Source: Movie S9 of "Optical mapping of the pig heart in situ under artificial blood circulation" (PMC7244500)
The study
The authors adapt optical mapping with fluorescent voltage-sensitive dyes to the open-chest, anaesthetised pig, with the heart left in the body, and test whether electrical activity can be recorded in normal and pathological conditions.

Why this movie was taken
It belongs to the arrhythmia tests, in which burst pacing faster than 10 Hz was used to induce ventricular tachycardia or fibrillation. The heart was on artificial blood circulation, with contraction suppressed by blebbistatin, and stained with the near-infrared voltage dye di-4-ANBDQBS. Colours run from blue (resting) to red (excited); the pink and white seen in the frames are not explained. Single panel, no labels or clock. The imaged area is the anterior surface, including right ventricle, anterior interventricular sulcus and left ventricle; which side is which is not marked. The field is 55 × 55 mm, 128 × 128 pixels (0.43 mm per pixel). The camera ran at 500 frames per second (2 ms apart); whether the 400 movie frames keep that spacing is not stated.

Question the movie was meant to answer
Where does electrical excitation appear on the heart surface during an induced arrhythmia, and how does it travel from frame to frame?

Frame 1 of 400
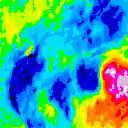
The ventricular wall of this pig heart is a sheet of cardiomyocytes joined by gap junctions. When one cell fires, sodium current depolarizes it, current flows into its neighbours, and an action potential travels on, leaving refractory muscle behind. In a normal beat the Purkinje network activates both ventricles almost together. Burst pacing faster than 10 Hz can push new impulses into muscle that has only partly recovered, so waves may block, break and re-enter. Here di-4-ANBDQBS reports membrane potential, blebbistatin blocks myosin so that the muscle can fire without pulling, and artificial circulation keeps the heart supplied. The experiment asks how excitation travels once the rhythm is disturbed.

At this moment the anterior surface is electrically uneven. One region at the edge of the field is strongly depolarized and continues into a broad, less depolarized area beside it, while muscle only 2–3 mm away is near rest. That steep step could be an advancing wavefront, or a line where conduction has failed; one frame cannot give direction. Other resting patches lie scattered across the surface, and a weaker, patchy signal at the opposite corner may be recovering muscle, early activation or background. This patchwork fits an arrhythmia but does not yet separate tachycardia from fibrillation.

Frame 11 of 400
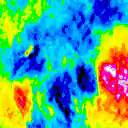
Two separate areas of muscle are now activating. Near the edge opposite the strongly depolarized region, muscle that was at or near rest fires: an area roughly 10 mm long depolarizes almost together within about three frames, then strengthens and widens as its border moves 7–8 mm into resting tissue. Such near-simultaneous firing suggests that excitation entered from outside the field or broke through from deeper in the wall; the surface view cannot tell which.

The first region is also travelling, but unevenly. Its upper border advances roughly 9–10 mm along the ventricle while its lower part loses depolarization, probably repolarizing behind the wave. At 2 ms per frame, both fronts would move at roughly 0.5 m/s, plausible for ventricular muscle. The side facing the central resting patch shifts only 1–2 mm, about 0.06 m/s, and that patch stays near rest. Conduction there is therefore either blocked or very slow, although poor dye signal could contribute. Two fronts could still belong to one circuit linked out of view.

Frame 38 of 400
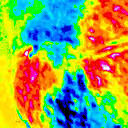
The two waves are now closing on each other across the middle of the heart surface. The second one first sweeps about 8–9 mm along the ventricle at roughly 0.4 m/s (if frames are 2 ms apart), then spreads sideways toward the centre at about half that speed. Cardiomyocytes pass current more easily end to end than side to side, and healthy pig ventricle conducts at about 0.5 m/s along fibres and 0.2 m/s across them (PMC11522836), so fibre direction may explain the difference, though partly recovered sodium channels would also slow a front.

The first wave reaches the upper limit of the field, then spreads inward at about 0.3 m/s while its lower muscle drops toward rest, supporting repolarization behind it. A moderately depolarized bridge now joins the two regions. If the fronts collide there, both should stop, because each meets refractory muscle.

The central patch mostly stays near rest, but its border with the first region has shifted about 5 mm, so muscle there conducts, only very slowly, near 0.1 m/s. No complete re-entrant loop is visible yet.

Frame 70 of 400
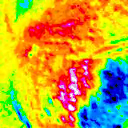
The two waves have met and fused, and the merged excitation spreads both ways along the ventricle from the junction. Upward, it joins the first wave's inward front and fires most of the upper resting muscle at about 0.4 m/s (if frames are 2 ms apart). Downward, fronts close on the central patch from both flanks and fire it last. That patch was therefore excitable and reached late; its firing rules out poor dye signal. It also showed the deepest rest, so its very strong signal may reflect local signal size rather than higher voltage.

Behind the first wave, muscle below its earlier path has repolarized to rest, and the second wave's band is fading. The merged front now heads along the lower edge toward this resting muscle, but slows from roughly 0.6 to 0.1 m/s. The muscle it is entering was already halfway back to rest near frame 6, more than 120 ms before, so incomplete recovery of sodium channels is a weak explanation; poor coupling or unfavourable fibre direction is at least as likely. Higher up, the same border shifts slightly toward the centre, as a repolarizing tail would. If the front gets through, it could re-enter the first wave's path; that has not happened yet.

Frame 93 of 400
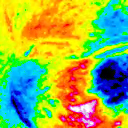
The stalled front has broken through into recovered muscle, so the excitation now has a plausible path for re-entry. Along the lower edge it crept only about 1 mm over the first few frames, then advanced 5–6 mm at roughly 0.3–0.4 m/s (if frames are 2 ms apart). It then ran to the side of the field where the first wave began. The change in speed lies at one place rather than following how long muscle has rested, which fits better coupling or fibre direction beyond a slow strip. The last stretch is so fast, with the far lower edge starting to depolarize before the front arrives, that excitation from below the field or from deeper in the wall probably contributed.

Higher up, the same border withdraws about 4 mm toward the centre as muscle repolarizes. Front and tail meet at a notch, probably the pivot of a turning wave. Muscle along the first wave's upper path and in the second wave's band is also repolarizing, which clears territory for another pass. The first wave's path just above the new front is still at rest, so the loop has not closed.

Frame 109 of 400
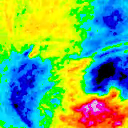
The front has turned up the ventricle and is re-exciting muscle the first wave used earlier, the clearest evidence of re-entry so far. For about eight frames it mainly works around the lower end of the resting patch. It then fires that lobe and pushes a narrow tongue about 7 mm upward at roughly 0.4 m/s (if frames are 2 ms apart). The tongue may follow better-recovered muscle or favourable fibre direction, though a contribution from deeper layers cannot be excluded.

Between the tongue and the notch, the front hardly advances, and the notch itself shifts only 1–2 mm. This supports a pivot, where a sharply curved front has too little current to excite the muscle ahead. Above the notch, the repolarizing border retreats about 3–4 mm, and the second wave's band and upper muscle also recover, leaving more excitable tissue ahead. Most of the first wave's path is still at rest, so a full circuit is not yet shown.

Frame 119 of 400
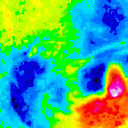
The re-entrant wave is now running freely up the ventricle along the first wave's earlier path. Its tongue lengthens by about 10 mm at a steady 0.5 m/s or so (if frames are 2 ms apart) and broadens toward the edge of the field. On its inner flank it gains only 2–3 mm, so a pocket of resting muscle remains between it and the notch. Sideways conduction in healthy pig ventricle is about two to two and a half times slower than lengthwise (PMC11522836), so fibre direction alone probably does not explain this. The pocket repolarized late: it came halfway back to rest only about 25 frames (50 ms) ago, whereas muscle in the tongue's path had rested for about 65 frames before firing. Its membrane is near rest, but its sodium channels may still be recovering.

Behind the turn, the central muscle repolarizes from both sides, shrinking to a narrow, weakly depolarized bridge, while the upper region's border withdraws about 5 mm. This lengthens the excitable gap ahead of the wave. The patch fired last earlier is also past its peak. Re-entry looks stronger, but the circuit has not closed.

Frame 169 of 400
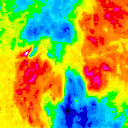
The arrhythmia is repeating itself: muscle on both sides fires again in nearly the order of the first pass, about 127 frames later. That is roughly 255 ms, or 4 cycles per second, if frames are 2 ms apart. This repetition favours an organised re-entrant tachycardia over fibrillation.

The re-entrant wave re-excites the first wave's path to the upper limit of the field at about 0.3–0.6 m/s, then spreads inward more slowly. Around frame 130 the second wave's strip also fires, with no visible link to the first, climbs, then widens toward the centre. The two have just fused across the middle, while muscle below repolarizes to rest, reopening the central route downward. The surface shows one pivot, at the notch, around which excitation turns in a single direction. A figure-of-eight circuit would need a second, oppositely turning pivot, which is not seen here and would have to lie outside the field or deeper.

The pocket's flank crept at under 0.1 m/s before most of it fired. By then the pocket had been repolarized for about 63 frames, as long as the tongue's muscle had when it fired, so lingering refractoriness cannot be the whole cause. Similar slowing occurred there last cycle; weak coupling or unfavourable fibre direction probably contributes.

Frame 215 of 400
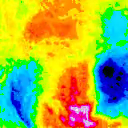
The re-entrant loop has now closed: excitation can be followed up the first wave's path, inward across the middle, down the centre and back along the lower edge, arriving about 127 frames after the last breakthrough (roughly 255 ms, if frames are 2 ms apart). Muscle in every direction around the notch has fired once, in sequence, and the pivot has stayed within about 1 mm of its place. This strengthens the case for organised tachycardia turning about a fixed site.

The fused wave first fired the upper muscle and closed on the central route from both flanks, so both waves feed this limb. Around frames 184–200 its lower front again slowed to about 0.1 m/s, then sped up. A delay at the same place twice, in muscle that had rested as long as faster muscle elsewhere, suggests a local structural cause more than incomplete recovery; it probably protects re-entry by giving muscle ahead time to recover. The final run, near 1 m/s, is again fast enough to suspect deeper or out-of-view input.

Meanwhile the second wave's band and most of the first wave's path repolarize, leaving both flanks at rest. The second wave's return path remains hidden, and no second pivot has appeared that would complete a figure-of-eight in this field.

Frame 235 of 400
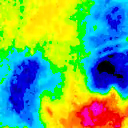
The re-entrant wave is making the same turn as last cycle, about 125 frames later, so its pivot and route look reproducible, as expected of tachycardia anchored by structure or stable refractoriness. For some seven frames the front mostly rounds the lower inner corner of the resting patch. It then climbs the first wave's path about 10 mm at roughly 0.4 m/s (if frames are 2 ms apart), but not evenly: the inner part gains about 5 mm and stalls, while a pointed tongue pushes on. Because this lag recurs where the pocket lagged before, poor coupling or unfavourable fibre direction, plus front curvature, is likely.

Behind the turn, repolarization narrows the depolarized central limb from about 23 to 10 mm, and the upper muscle loses depolarization. Both flanks sit nearer rest, so the tongue has recovered muscle ahead. The second wave's strip is still quiet; if the period holds, it should fire near frame 255.

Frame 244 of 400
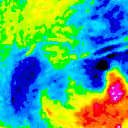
The re-entrant wave keeps climbing while its own tail clears the muscle behind it. The tongue gains about 8 mm, speeding up from roughly 0.35 to 0.5 m/s (if frames are 2 ms apart), probably as it leaves the tight turn and its front becomes less curved. Its inner flank moves only 1–3 mm, so the pocket stays at rest, as it did at this stage last cycle. Muscle 2–3 mm ahead of the tip is already slightly depolarized. That may be current spreading forward through gap junctions, or a front in deeper layers: in rabbit ventricle, 90% of the light collected from this dye comes from depths up to about 5 mm (PMC4400155).

Meanwhile the central limb finishes repolarizing. It thins, then parts around frame 241, separating the fading upper muscle from the active lower muscle. The upper muscle's border withdraws about 5–6 mm, leaving ragged streaks that may reflect vessels or slight residual motion as much as uneven recovery. Muscle is thus back near rest between head and tail, consistent with an excitable gap, although voltage alone cannot prove sodium channels have recovered. The second strip remains quiet.

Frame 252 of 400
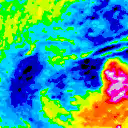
The re-entrant wave now slows at its tip and widens instead. Its tongue first climbs about 3 mm at nearly 0.5 m/s (if frames are 2 ms apart), then only about 1.5 mm more at roughly 0.15 m/s as it nears narrow oblique bands across its path. These bands may be vessels with fat or differently coupled muscle. They depolarize slightly ahead of the front, suggesting spreading current or deeper activation, although residual motion could contribute.

The outer flank fires muscle out to the edge of the field, while the inner flank gains only 1.5–2 mm, near 0.1 m/s. Its steep voltage step fits a slow front, because muscle a short distance ahead lags well behind. The pocket therefore stays at rest.

Behind the wave, the lower muscle, central limb remnant and upper muscle keep repolarizing, widening the recovered route inward. The second strip has not fired; its resting patch shortens about 2 mm at the lower end, only a possible beginning.

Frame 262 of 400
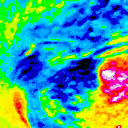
The second wave has now fired on schedule. Its strip depolarizes around frames 256–258, about 128 frames after its last firing, so both sides share one period, as expected of a linked circuit or of one side driving the other. Quiet muscle still separates them, so any link is hidden.

The strip's upper border then climbs about 8–9 mm at nearly 0.9 m/s (if frames are 2 ms apart), while muscle out to the edge fires almost together. This probably reflects excitation arriving from outside the field or deeper layers, as well as surface conduction. Its inner border hardly moves, repeating the earlier delay before sideways spread.

The re-entrant wave's inner flank gains only 1.5 mm, still below 0.1 m/s, although the pocket has moved further toward rest. Slow conduction there despite fuller repolarization favours poor coupling or fibre direction. Near its tip, the oblique bands depolarize more strongly, but the strip between them stays low. Behind it, the lower muscle continues repolarizing, reopening the central route.

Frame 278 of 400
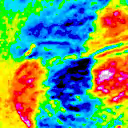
Both waves are now spreading toward each other, again in last cycle's order. The re-entrant wave fires muscle beyond the oblique bands by about frame 265, then reaches the upper limit of the field at roughly 0.4 m/s (if frames are 2 ms apart) and spreads inward at about 0.3 m/s. The strip between the bands only rises slightly, although muscle on both sides is active. Excitation probably passes beneath it, which favours a vessel or fat over true block; the tip's earlier slowing there may be partly a surface effect.

The second wave fires the patch above its strip by about frame 273 at roughly 0.5 m/s, then nearly stalls at the patch's upper edge. Its inner flank, almost still before, now advances 7–8 mm toward the centre at about 0.25 m/s, consistent with slower conduction across fibres.

The pocket's flank still creeps below 0.1 m/s, facing muscle near rest. The lower muscle repolarizes further in patches, clearing the return route. The fronts have not yet met.

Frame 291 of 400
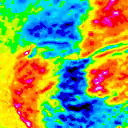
The two waves are closing in on the last resting muscle between them, and first contact is forming on last cycle's schedule. A thin, moderately depolarized bridge now nearly links them above the pocket, about 127 frames after a similar link first formed in the previous cycle. Part of it was flecked with signal earlier, so a vessel or deeper excitation may contribute.

The second wave brings its inner flank 5–6 mm nearer the centre at about 0.2 m/s (if frames are 2 ms apart). Facing it, the pocket's flank, previously below 0.1 m/s, gains about 3 mm and quickens slightly after frame 285. The pocket narrows from roughly 19 to 12 mm, and its deepest rest begins to lift, probably as current arrives ahead of both fronts. In the upper muscle, the re-entrant wave advances 3–7 mm inward, fastest near the upper limit.

Below, muscle near the first wave's path repolarizes further, clearing the downward and return routes. Much of the pocket and upper muscle has yet to fire.

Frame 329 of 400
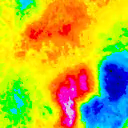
The two waves have fused, and their merged excitation has turned down the central route into the same slow zone for a third time. The pocket fires from both sides by about frame 310. Its flank, which had been creeping, quickens to nearly 0.2 m/s (if frames are 2 ms apart), probably because each front supplies current to the shrinking muscle between them. Over similar frames, most of the upper resting muscle fires too.

The downward front then enters the most deeply resting lower muscle but gains only 2–3 mm after frame 316, about 0.1 m/s. This delay, some 125 frames after the last, strengthens the case for an obligatory slow zone. Meanwhile, the first wave's path returns to rest and its tail retreats inward, meeting the slow front at the notch, while the second strip begins repolarizing.

The far lower corner now depolarizes slightly, with resting muscle between it and the front. This hints at input from outside the field or deeper layers, as suspected in the earlier fast runs. The loop has not yet closed again.

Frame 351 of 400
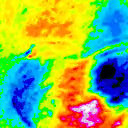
The loop closes for a third time: excitation returns along the lower edge to the first wave's path by about frame 340–344, some 127–129 frames after the previous return. The slow front gains about 1 mm to frame 333, jumps roughly 4 mm by frame 336, then creeps again.

The lower corner was already depolarizing while resting muscle separated it from this front, and the last muscle fires from the lower edge upward. Input from below the field or deeper layers therefore probably shares in the fast run. The full turn can nevertheless be followed on this surface, with muscle all around the notch firing in sequence.

Higher up, the central limb's border withdraws about 4 mm as muscle repolarizes, re-forming the turn. The second wave's band and the first wave's upper path return to rest, reopening both flanks.

The oblique bands now stand out amid repolarizing muscle, with a paired high-low streak opposite; this favours a vessel with residual motion over my earlier reading of current spreading ahead of the tip.

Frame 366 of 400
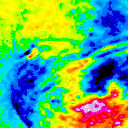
The re-entrant wave is turning up the ventricle for a third time, about 128 frames after the last turn. Between about frames 349 and 362 the front works around the lower lobe of the resting patch, taking much the same time as in both earlier turns. It then cuts across the lobe's inner side and sends a narrow tongue up about 5 mm at roughly 0.4 m/s (if frames are 2 ms apart), fastest at the end. Most of the lobe fires, its outer edge lagging. Only muscle within a few millimetres of the pivot fires noticeably late this time, so the pivot may have shifted 2–3 mm while the rest of the circuit keeps its rhythm, as expected if its length and conduction hardly change from beat to beat.

The inner stretch between tongue and notch gains nothing, repeating the pocket's lag. Behind the turn, the central limb repolarizes from both sides, narrowing from about 20 to 9 mm, and the upper muscle also fades. The second strip is quiet; on its earlier rhythm it should fire near frame 384.

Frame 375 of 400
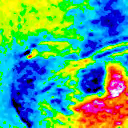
The re-entrant wave has left its pivot and is running up the ventricle for a third time. Its tongue climbs about 8 mm at roughly 0.45 m/s (if frames are 2 ms apart), fastest around frames 369–371, and fires muscle out to the edge of the field. The tip nears the oblique bands about 128 frames after a similar approach last cycle, so the circuit keeps nearly the same period.

The inner flank gains only about 1 mm, leaving the pocket at rest, as before. Muscle just ahead of the tip and in the pocket's upper part rises slightly before firing, probably from current spreading through gap junctions or a deeper front.

Behind the wave, the central limb breaks into weakly depolarized fragments, extending the pocket's resting area about 3 mm inward. The upper muscle also repolarizes, its lower border withdrawing 3–4 mm, so the inward route is clearing. The second strip remains quiet.

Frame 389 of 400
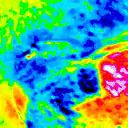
The second wave has fired again, about 127 frames after its last activation and close to the predicted time, so both sides still share one period despite resting muscle between them. The lower edge corner starts first, around frames 382–384; by frame 385 a small island also depolarizes inside the strip, beyond a thin line of low signal, perhaps a vessel. By frame 387 the two areas nearly join, and the upper border has moved about 4–5 mm at roughly 0.7 m/s (if frames are 2 ms apart). Because the edge leads, the island need not be a separate breakthrough; the front may simply pass beneath the line. Yet an area about 8–9 mm across fires within two or three frames, too fast for ordinary conduction along the surface, so excitation probably rises from deeper muscle or sweeps in from outside the field. The inner border then hardly moves, as before.

Opposite, the re-entrant wave climbs about 5 mm at only 0.2 m/s to reach the oblique bands, and muscle beyond them begins to depolarize, again on schedule. Its inner flank gains 2–3 mm, near 0.1 m/s, although the pocket is closer to rest, supporting poor coupling or unfavourable fibre direction. Upper and central muscle keep repolarizing, reopening the route for another pass.

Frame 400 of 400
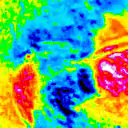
Both waves are again spreading into recovered muscle, so the movie ends as a further pass begins. Beyond the oblique bands, the re-entrant wave climbs about 8–9 mm at roughly 0.4 m/s (if frames are 2 ms apart), while also spreading inward. The strip between the bands depolarizes too, late and weakly.

Opposite, the second wave climbs 8–9 mm at about 0.4 m/s and fires the patch above its strip, some 127 frames after last cycle. Its inner flank now advances roughly 6–10 mm, at about 0.3 m/s or a little more. The pocket's other flank still creeps at only about 0.1 m/s, favouring a fixed local cause. Lower muscle repolarizes, reopening the central route.

About 20 mm of muscle still separates the fronts, so the next fusion is not seen. Three returns about 127 frames apart, roughly four cycles per second, around a pivot that moves only a millimetre or two, support organised re-entrant tachycardia rather than fibrillation. A whole turn can be followed on the surface, although the second wave's supply and part of the fast lower run probably lie deeper or outside the field.

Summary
Gap junctions carry depolarizing current between cardiomyocytes; each excited cell is then refractory until it repolarizes. Re-entry lasts if the returning wave always meets recovered muscle. Here one wave climbed one side of the heart surface from frame 1 while a second appeared on the opposite side by frame 11. They fused centrally by frame 70, and excitation turned downward, slowed near the lower edge, then returned to the first side around frame 93. It climbed the earlier path by frames 109–119. The sequence repeated: fusions were visible near frames 164–169 and 291–310, returns around 215 and 340–344, and the second side fired near 130, 257 and 384. The movie ends with both waves spreading toward another fusion. The period, about 127 frames, is roughly 255 ms, or four cycles per second, if frames are 2 ms apart, as in the same paper's clocked pacing movie at 250 ms. Throughout, excitation turned in one direction around a single pivot that stayed within a millimetre or two. This supports organised re-entrant tachycardia over fibrillation.

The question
The movie answers the question largely. Surface travel is clear: excitation runs up one side (frames 109–119, 235–262, 366–400), spreads inward to meet a second wave from the opposite side (38–70, 278–310), then passes down the centre and back along the lower edge (70–93, 184–215, 316–344). Muscle on every side of the pivot fires in sequence, so a complete circuit can be followed on the surface. The authors' caption agrees: re-entry around a possibly stable anatomical obstacle, with the main wave drawing in waves from the opposite side. How the rhythm began is not answered, because the recording starts with it under way. The second wave's supply is unseen, and fast runs along the lower edge suggest deeper or out-of-field input. No second, oppositely turning pivot appears, so a figure-of-eight would need one outside the field or deeper. Speeds depend on frame spacing.

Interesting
First, the pivot sits in a patch about 12 mm long and a few millimetres wide where the voltage signal is much smaller than in nearby muscle. Some loss of signal is expected at any pivot, but the elongated shape could mark damaged muscle, and in other work rotors often anchor to fibrotic scar (PMC6319787). Confidence is moderate; mapping the patch during slow pacing, then histology for fibrosis, would test it.

Second, two slow stretches meet at this pivot: the pocket's flank, below or near 0.1 m/s (frames 244–278, 375–400), and the downward front, near 0.1 m/s (70–76, 184–200, 316–336). Both are slower than conduction across fibres in healthy pig ventricle, about 0.2 m/s (PMC11522836), yet muscle there has rested as long before firing as faster muscle elsewhere. That makes poor coupling or structure more likely than incomplete recovery. I am fairly confident of the slowing, less of its cause; fibre and connexin43 histology, entrainment pacing and local ablation would test it.

Third, an area 8–9 mm across on the second side fires within two or three frames each cycle, and the lower corner depolarizes ahead of the front near 329. Both suggest input from deeper muscle, Purkinje fibres or outside the field; this dye can collect light from several millimetres down (PMC4400155). Confidence is moderate for hidden input, low for its source; needle electrodes through the wall, with endocardial mapping, would test it.

